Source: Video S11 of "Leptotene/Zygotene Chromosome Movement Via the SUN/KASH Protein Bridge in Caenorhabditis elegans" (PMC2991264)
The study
The authors film the nuclear envelope protein SUN-1, tagged with GFP, in germline nuclei of living adult hermaphrodites immobilised with levamisole. They compare wild type with mutants affecting early meiosis, tracking the GFP signal over time.

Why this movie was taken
It is one of several on meiotic regulators. The worms are prom-1(ok1140) mutants; PROM-1 is an F-box protein already known to control progression through early meiosis. SUN-1::GFP (white on black, the only marker) labels the inner nuclear envelope and its brighter aggregates, called foci (small) or patches (large), thought to mark where chromosome ends attach. Chromatin is not stained. The three panels side by side are three independent, enlarged nuclei, not successive times. Frames are maximum projections of optical sections 1 µm apart. Stacks were generally taken every 5 s for 15 min; this file has 90 frames and no clock, so its exact frame interval is uncertain. Scale bar 2 µm.

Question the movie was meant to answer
Without PROM-1, how do the SUN-1 aggregates behave over time, in number, position, any movement and any contact with one another?

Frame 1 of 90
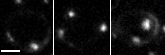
SUN-1 spans the inner nuclear membrane and binds the KASH protein ZYG-12 in the outer membrane, forming a bridge from chromosomes to cytoplasmic dynein and microtubules. In wild-type worms entering meiosis, chromosome ends called pairing centres attach to this bridge. CHK-2-dependent signalling promotes SUN-1 aggregation there, and the attached ends are then driven along the envelope, where aggregates meet, fuse and separate while homologues find partners. PROM-1 is needed for timely progression into this stage, and its loss is known to impair homologue pairing. The movie asks whether the remaining attachment sites still form, travel and meet.

At the start, these mutant nuclei have concentrated SUN-1 into a few well-separated aggregates, with only a weak pool in the rest of the envelope, seen as partial rims. The middle nucleus carries three obvious aggregates around its periphery. The left has a bright one and a fainter, elongated one, plus two at the crop edge that may belong to it or to neighbours. The right has a large patch and a smaller one; the patch appears inside the rim, probably because it sits on the upper or lower nuclear face in projection. So aggregation can occur without PROM-1, probably at only some chromosome ends. One frame cannot reveal movement, and chromatin is unstained.

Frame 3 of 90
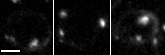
The SUN-1 aggregates are mobile without PROM-1, so these envelope attachment sites probably still connect to the cytoplasmic dynein–microtubule machinery. In the middle nucleus, the upper aggregate travels almost 1 µm along the periphery over two intervals and another shifts about 0.5 µm, while the third barely moves. These unequal displacements argue against simple drift or rotation of the whole nucleus. At the right, the large patch moves about 0.5 µm while its rim stays nearly in place, and a focus from the crop edge approaches the rim's lower end, though it could belong to a neighbouring nucleus. The left nucleus changes less.

The aggregates also deform: one in the middle nucleus briefly becomes two-lobed and then compact, and the right patch stretches before rounding up. Probably uneven pulling shifts several attachment sites clustered within them, but motion during stack acquisition could also stretch the signal. No separate aggregates clearly meet and fuse yet.

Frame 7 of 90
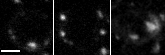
SUN-1 aggregates can come apart without PROM-1. In the middle nucleus, the bright aggregate facing the other two becomes two-lobed, then resolves within about one interval into two foci roughly 1.6 µm apart, which drift slightly further and stay separate. Each is dimmer than the parent, so the parent's SUN-1 was probably shared between them. This supports the earlier idea that one aggregate can hold several attachment sites, probably pulled in different directions by dynein. Without a chromatin label, we cannot tell whether the parted ends were homologous.

On the opposite side of that nucleus, a faint streak extends along the envelope from the lower aggregate, while in the left nucleus a weak pair shifts along the periphery together. At the right, the large patch lurches almost 1 µm toward the rim in the last interval as the smaller focus stays nearly put. It also dims and spreads, through loosening or just a change in focus. The spot entering below the middle nucleus may belong to a neighbour.

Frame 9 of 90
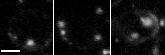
SUN-1 aggregates in the middle nucleus now move toward and away from one another, as expected if separate motors pull each attachment site. After a nearly still interval, the upper of the two aggregates on one side slides about 0.7 µm along the envelope toward its almost stationary neighbour. Their spacing falls from about 1.6 to 0.9 µm, a close approach, but the two peaks remain distinct, so this is not yet fusion. On the opposite side, one product of the earlier split jumps about 1 µm while its sister stays put, widening their gap to nearly 3 µm. With two aggregates moving and two holding, whole-nucleus drift is unlikely.

In the right nucleus, the large patch backs away from the rim by about 0.7 µm, leaving a distinct SUN-1 arc. Its earlier spreading was therefore probably partly overlap with that rim. The patch also grows a short point, perhaps one site being pulled outward. The left nucleus's main aggregate merely rounds up and barely moves.

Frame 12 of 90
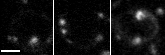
SUN-1 aggregates in the middle nucleus touch briefly and then part, so contact is possible without PROM-1 but here does not last. The closely spaced pair first closes to about 0.5 µm, its signals joined but its two peaks still distinct, then reopens over the next two intervals to about 1 µm. The attachment sites were probably pulled apart by opposing dynein forces before anything held them together. Whether they carried homologues is unknown. Across that nucleus, the upper product of the earlier split turns back about 0.4 µm toward its sister.

In the right nucleus, the large patch makes successive steps of about 0.5 µm, ending along the upper rim while the far rim barely shifts. The point seen earlier pulled out no separate focus; instead the patch tightens and ends notched, like a horseshoe, consistent with several sites rearranging while travelling together. The smaller focus moves outward about 0.5 µm, then mostly holds. The left nucleus's main aggregate creeps about 0.5 µm and loosens.

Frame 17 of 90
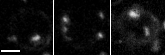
The smaller SUN-1 aggregate in the right nucleus breaks into rapid movement, so without PROM-1 an attachment site can still switch from near-rest to fast travel, probably as dynein engages. It creeps at first, then moves inward from the lower rim in two steps of about 0.7 and up to 1 µm, apparently across one face of the nucleus in projection, while the rim hardly shifts. It resolves into two faint foci about 0.7 µm apart, then reappears as one elongated body. That suggests sites pulled apart and rejoining, although movement between optical sections could also produce a brief double image. The large patch flattens along the envelope and slides about 0.6 µm, staying whole.

In the middle nucleus, the pair that had touched parts to about 1.5 µm, pauses, then returns to about 1 µm with faint SUN-1 between the peaks: repeated approach without stable union. In the left nucleus, the weak pair spreads, then closes into one broad signal, possibly contact but too dim to call fusion.

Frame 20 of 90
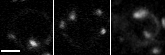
SUN-1 aggregates in the middle nucleus travel as a loose procession: the two that had repeatedly approached now move the same way along the envelope. The upper leads by about 0.8 µm and the lower follows by nearly 0.6 µm. Their spacing narrows to about 0.8 µm, then reopens to 1.3 µm, again without lasting union. Dynein probably pulls both sites along similar microtubule tracks at different speeds, though linkage between them is possible. Their lead brings the upper one to within about 2.9 µm of the upper split product, from 3.8 µm. All four aggregates share some displacement, so slight nuclear drift may contribute, but it cannot explain this convergence.

In the right nucleus, the large patch slides about 0.6 µm and stretches along the envelope without splitting. The smaller focus rounds up, favouring one body over two separated sites, then moves outward about 0.5 µm. The left nucleus's main aggregate stays nearly still, then jumps about 0.6 µm, another abrupt start.

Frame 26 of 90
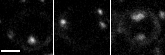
SUN-1 aggregates in the middle nucleus now seem to fuse, so the sites that had kept touching and parting can merge without PROM-1. The pair's spacing shrinks steadily from about 1.4 to 0.6 µm over five intervals. At first the lower aggregate climbs the envelope; then the upper one reverses and slides down to it. By the last frame a single compact, brighter body remains, as expected if their SUN-1 has pooled. Only one frame shows this so far, and overlap in projection could mimic it; whether homologues met is unknown.

Across that nucleus, the lower split product jumps about 1.2 µm toward its sister. A continuous SUN-1 strand joins them for two frames, then they part to about 1.5 µm, the lower one tapering toward its partner. Probably dynein pulled apart a contact that had not been stabilised.

In the right nucleus, the smaller focus moves about 0.6 µm in one step, then slows; the large patch stays whole. The left nucleus barely changes.

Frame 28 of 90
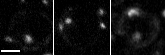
The apparent SUN-1 fusion in the middle nucleus does not last: the compact body resolves within one interval into two foci about 0.9 µm apart, then 1 µm. The previous note's fusion is therefore better read as another brief contact, or overlap in projection. The brighter focus shifts about 0.6 µm inward, probably over one nuclear face, while its dimmer partner stays at the rim. Dynein probably draws them apart before anything stabilises the contact. Across that nucleus, the earlier split products hold at 1.4–1.5 µm, so nuclear drift cannot explain the separation.

In the right nucleus, the large patch slides about 0.7 µm in one step, bending along the envelope with a bright lobe at its leading end, then slows without shedding that lobe. The smaller focus steps about 0.5 µm the same way as the rim stays put, suggesting shared pulling or linkage, though rotation within a stable outline is possible. In the left nucleus, the main aggregate and weak pair start slowly, then each shift 0.3–0.4 µm.

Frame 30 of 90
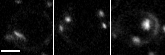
SUN-1 attachment sites in the left nucleus break from near-rest into travel, so without PROM-1 even the slowest aggregate here can be hauled along the envelope. The main aggregate slides about 0.4 µm toward the weak pair, then about 0.9 µm more, while stretching into a 1.4 µm streak, probably because dynein pulls its leading sites harder than the trailing ones resist. Motion during the stack could exaggerate that length. Their edges now meet in projection, but fusion is not shown.

The middle nucleus's four foci shift by no more than about 0.2 µm and stay separate, so mobility varies between nuclei and a given site can pause while others run.

In the right nucleus, the large patch and smaller focus each creep only 0.2–0.3 µm in the first interval while the rim stays in place. The last image of that nucleus is an exact repeat of its opening one, a file-assembly error, so the apparent leap of the patch away from the upper rim is not a biological event and nothing can be said about this nucleus at that moment.

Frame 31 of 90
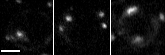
SUN-1 in the left nucleus's main aggregate recoils from a streak into a compact body, as if tension had eased, so the pulled sites were probably still linked to one another. The aggregate's bright part shifts only about 0.2 µm. The weak pair beside it resolves again into two faint peaks, so their meeting left no fusion; touching edges in projection are not enough to join sites, at least here.

The middle nucleus's four foci barely move, by less than about 0.15 µm, and remain separate.

The right nucleus can be compared only with its last genuine image, two intervals earlier, because a repeated opening image stands between them. Across that gap the large patch has moved just 0.3 µm along the upper rim, still whole and slightly bent along the envelope. The smaller focus, a neighbour's spot and the rim are nearly where they were. The patch was therefore resting against the upper rim, with no sign of an out-and-back excursion, a tissue twitch or a tilt of the nucleus.

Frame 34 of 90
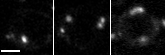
Two SUN-1 aggregates that came from one parent are being drawn back together in the middle nucleus, so separation without PROM-1 is reversible. The split products close from about 1.2 to 0.6 µm, mostly in a single interval as the upper one slides along the envelope. The lower then shifts inward. Their signals touch, but two peaks remain, so this is contact rather than shown fusion. The pair across that nucleus holds at 1.3–1.4 µm, which argues against whole-nucleus drift and favours local pulling, probably by dynein.

In the left nucleus, the main aggregate retreats from the nearly still weak pair by about 0.7 µm in one step, descends about 0.5 µm, then slows and brightens as it compacts. That close approach ended without a lasting union.

In the right nucleus, the smaller focus jumps about 0.7 µm and the large patch about 0.5 µm in broadly the same direction while the rim holds. Shared pulling or linkage is possible; a neighbour's spot also shifts slightly that way, so local tissue movement is not excluded. The patch then stretches to about 1.7 µm without splitting, probably because its sites are pulled unequally.

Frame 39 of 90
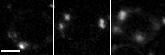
The large SUN-1 patch in the right nucleus makes a long run without PROM-1, good evidence for active hauling of a whole cluster of sites. It first gathers into a compact, bright body, perhaps because its sites align in projection, then stretches to about 1.5 µm along the envelope. It next takes two successive steps of about 1 µm, a thin tail trailing behind, and rounds up again, leaving a faint arc of SUN-1 on the rim it has vacated. The smaller focus, far rim and neighbour's spot hardly move during those steps, so tissue twitch or nuclear rotation is unlikely. Dynein probably pulls some sites ahead while linked ones catch up.

In the middle nucleus, the split products now stay in contact throughout, longer than at their earlier meeting. They draw into one elongated body, swing their axis, then show two peaks again, no more than about 0.6 µm apart: persistent association, but not fusion. Across that nucleus, the other pair closes from about 1.4 to 1.15 µm.

The left nucleus's main aggregate briefly extends toward the weak pair, then moves about 0.7 µm away along the envelope without uniting.

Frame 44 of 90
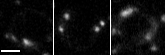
SUN-1 aggregates let go of even a prolonged contact in the middle nucleus, so the association noted before was longer-lived but not stable without PROM-1. The split products stay joined for two more intervals and narrow to a neck. The lower then steps about 0.6 µm away while its sister stays put, opening a 1.2 µm gap that shrinks back to 0.8 µm. One site was probably pulled harder by dynein; partial return could reflect reversed pulling or elastic recoil of chromatin. Across that nucleus, the lower aggregate stretches into a streak, then compacts, leaving the pair 1.5 µm apart.

In the right nucleus, the patch finishes its run and a small focus condenses about 2 µm behind it, on the stretch of rim it has just left and where its faint tail lay, still linked by faint SUN-1. It is probably a lagging site shed during the run, though it could have entered the imaged volume. The patch then reverses and the focus moves to meet it, each covering about 0.6 µm, until one elongated body remains. That suggests the sites were still tethered and rejoined, though projection could mimic it. The smaller focus moves about 0.9 µm to the far rim. The left nucleus's main aggregate shifts about 0.6 µm, then elongates, away from the weak pair.

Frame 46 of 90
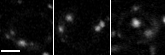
The large SUN-1 patch in the right nucleus appears to come apart again, so the joining noted before was probably another reversible contact. The patch keeps its stretched form for one interval. Then its bulk moves about 1.4 µm inward, apparently over one nuclear face, and compacts, while a dim focus stays within about 0.3 µm of where its leading lobe lay. The resulting gap is about 1.5 µm. Dynein probably hauled most of the linked sites away and left one behind. The neighbour's spot beside the far rim and the rim itself barely shift, which argues against a tissue twitch, though a change in depth remains possible. The smaller focus moves about 0.7 µm along the far rim, then partly back.

In the left nucleus, the main aggregate slides about 0.6 µm toward the weak pair, leaving a faint focus behind it, perhaps a shed site.

In the middle nucleus, the split products close from 0.8 to under 0.7 µm and touch again, still as two peaks; the opposite pair stays about 1.5 µm apart.

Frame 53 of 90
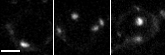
Contacts between SUN-1 aggregates remain reversible without PROM-1. In the middle nucleus, the split products draw into one two-lobed body, part to 0.9 µm, close to under 0.7 µm, then part again. The upper one thins into a short rod and the lower finally shifts inward, probably under unequal dynein pulling. Across that nucleus, the upper aggregate stretches as it takes a 0.5 µm step, then a shorter one, away from its nearly still partner, widening their gap from 1.5 to 2.2 µm.

In the right nucleus, the smaller focus glides about 1.3 µm to the lower rim over several intervals, then stalls, while the large patch only wobbles. The patch becomes two-lobed and later notched, consistent with rearranging sites. It does not rejoin the focus left at the rim.

The left nucleus's main aggregate loosens, then brightens and compacts. The faint focus beside it disappears, so site shedding is unconfirmed. The weak pair blurs into a dim band along the envelope, too diffuse to call fusion.

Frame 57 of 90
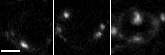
SUN-1 aggregates keep pulling apart and drawing back together without PROM-1, and one left-behind site now seems to rejoin its patch. In the right nucleus, the large patch stays compact for two intervals, then loosens, dims and sends a point toward the dim focus at the upper rim. Their gap shrinks from about 1.3 to 0.9 µm, and by the last frame one uneven, elongated body remains. That revises the previous note's lack of rejoining, though projection overlap could mimic it. The separated sites may still be tethered, or dynein may have reversed direction.

In the middle nucleus, the split products spring from 0.9 to 1.7 µm apart in one interval, then close over the next three to 0.9 µm, while both end up farther along the envelope. Opposite, the upper aggregate rests, then takes two steps of about 0.4 µm, narrowing its gap from 2.2 to 1.7 µm.

The left nucleus's main aggregate stretches about 0.5 µm toward the weak pair and returns. That pair shows two faint peaks again, so its blurring was not fusion.

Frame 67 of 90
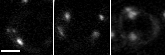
SUN-1 attachment sites keep separating and meeting again without PROM-1, and the reunion I reported last time did not hold. In the right nucleus, the large patch first compacts and moves about 0.5 µm inward, leaving a faint focus at the upper rim, so that "rejoining" was brief contact or projection overlap. Their gap reaches about 2 µm, then narrows as the patch loosens and climbs back to the rim; it ends with a second lobe about 0.6 µm away, probably this focus meeting it again. The smaller focus slides about 0.7 µm one way along the lower rim, glides about 0.8 µm back, then steps a further 0.6 µm inward while the rim holds, favouring local pulling, probably by dynein.

In the middle nucleus, the split products first hover near 1 µm, then part to about 2 µm over three intervals, mainly because the upper runs along the envelope. They then hold there; the opposite pair stays at roughly 1.5–1.8 µm, arguing against nuclear drift.

The left nucleus's main aggregate rests, then steps 0.4 µm toward the still-separate weak pair.

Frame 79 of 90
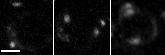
SUN-1 attachment sites go on parting and regrouping without PROM-1, and still none stays merged. In the right nucleus, the two lobes that had met stretch into one body, then separate to about 1.5 µm as the patch slides along the upper rim. The patch then returns, so the lobes touch again at about 0.7 µm: another repeatable meeting, perhaps because the sites remain tethered. The smaller focus retreats about 0.5 µm to the lower rim and flattens against it.

In the middle nucleus, the split products close from about 1.9 to 1.2 µm, mostly early, as the upper one descends the envelope toward its nearly still sister. Opposite, the lower aggregate stretches, briefly shows two peaks and spreads into a dim arc while its partner stays compact. Loosening or a change in depth could explain this; bleaching alone would not.

In the left nucleus, the main aggregate elongates, then steps about 0.5 µm along the envelope, probably under dynein pulling, and later shifts again. A crop-edge aggregate of uncertain ownership runs about 1 µm in two quick steps.

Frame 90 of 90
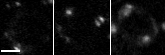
SUN-1 attachment sites are still mobile and able to meet at the end without PROM-1. In the middle nucleus, the lower split product closes most of the gap, mainly over about three intervals midway. The pair goes from 1.2 to about 0.5 µm apart, forms a brief horseshoe, and ends as two parallel rods about 0.6 µm apart: close association, not shown fusion. Opposite, the upper aggregate moves about 0.7 µm away from a partner now thinned into a streak along the envelope.

In the right nucleus, the patch's lobes stretch to about 1 µm, then draw together into one lumpy body for several intervals, but two touching peaks 0.5–0.8 µm apart are distinct again in the last frames: another contact that keeps its parts rather than a fusion. The smaller focus spreads along the lower rim, compacts about 1.7 µm from its start, then turns back, ending about 0.6 µm from that far point. Fast travel during stack acquisition may have smeared it.

In the left nucleus, the lower bright aggregate finally slides about 0.4 µm and elongates, while the upper-edge aggregate parts into two foci.

Overall, a few aggregates keep moving and meeting, probably dynein-driven, but lasting union is not demonstrated; homologue identity is unknown.

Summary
SUN-1 and ZYG-12 bridge the nuclear envelope, coupling chromosome ends to cytoplasmic microtubules and dynein. Without PROM-1, SUN-1 still gathers into a few aggregates, probably attachment sites, and they keep moving to the end. Times below assume 5 s per frame, which is uncertain.

In the middle nucleus, one of three aggregates splits by frame 7 (about 30 s), leaving four. The opposite pair approaches and parts repeatedly, and appears as one body at frame 26 (about 2 min) but as two by frame 28. The split products stay in contact through frames 34–39 (about 3 min), part by frame 44 and end as close parallel rods. The right nucleus's large patch travels, stretches and recoils. It runs about 2 µm along the envelope around frames 37–40, a small focus appears behind it by frame 41 (about 3 min 20 s), and the two then meet and part repeatedly, ending in contact but with two peaks. The left nucleus's main aggregate moves in bursts, including a slide of about 1.2 µm by frame 30. Unequal movements within one nucleus favour local pulling, though neither dynein nor chromosomes were visible. The right nucleus's image at frame 30 is an exact repeat of frame 1, so its apparent 2 µm leap out and back is a file error, not movement.

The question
The movie answers this partly. Each nucleus shows about two to four obvious aggregates, fewer than the twelve unpaired pairing centres possible, though weak or clustered sites could be missed. They lie mostly at the periphery, or apparently over one nuclear face. They alternate between rest and steps of roughly 0.5–1 µm, at most about 1.4 µm (frames 3, 17, 39, 46). They split (7), touch and part (12, 26–28, 44), and rejoin at least in projection (44, 57). So movement and contact persist without PROM-1, but durable fusion is not shown: every merged body that could be followed later showed two peaks again, including the right patch at the end. The study's film of SUN-1::GFP in worms with normal PROM-1 also shows several aggregates that move, stretch into streaks, meet and part. Its bright-spot counts per crop overlap with those here, but neighbours enter the crops and only three nuclei are shown for each. That comparison, uncertain timing and unstained chromatin prevent conclusions about reduced numbers or rates, lost attachments or homologue pairing.

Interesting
1. The middle nucleus's split products repeatedly meet again after parting by up to about 3 µm. They may be tethered through chromatin, or simply confined to one region. My confidence in the returns is high, in a tether low. Labelling individual pairing centres and comparing returns with randomised tracks would test this.

2. The right nucleus's large patch stretches, trails a tail and recoils while mostly staying whole. Several linked sites may be pulled unequally. My confidence is moderate, because movement between optical sections also distorts shape. Faster volume imaging with labelled pairing-centre proteins, with and without dynein depletion, would separate these.

3. A small focus appears on the stretch of rim that this patch has just left (frame 41), where its tail lay, and later meets it near frames 44, 57, 67 and 79. It may be one lagging site that stays tethered to the cluster. I am fairly confident of where it appears, less so that it is the same site each time, because it is faint and sometimes lost. Following single labelled pairing centres in faster stacks would show whether one chromosome end is shed and recaptured.

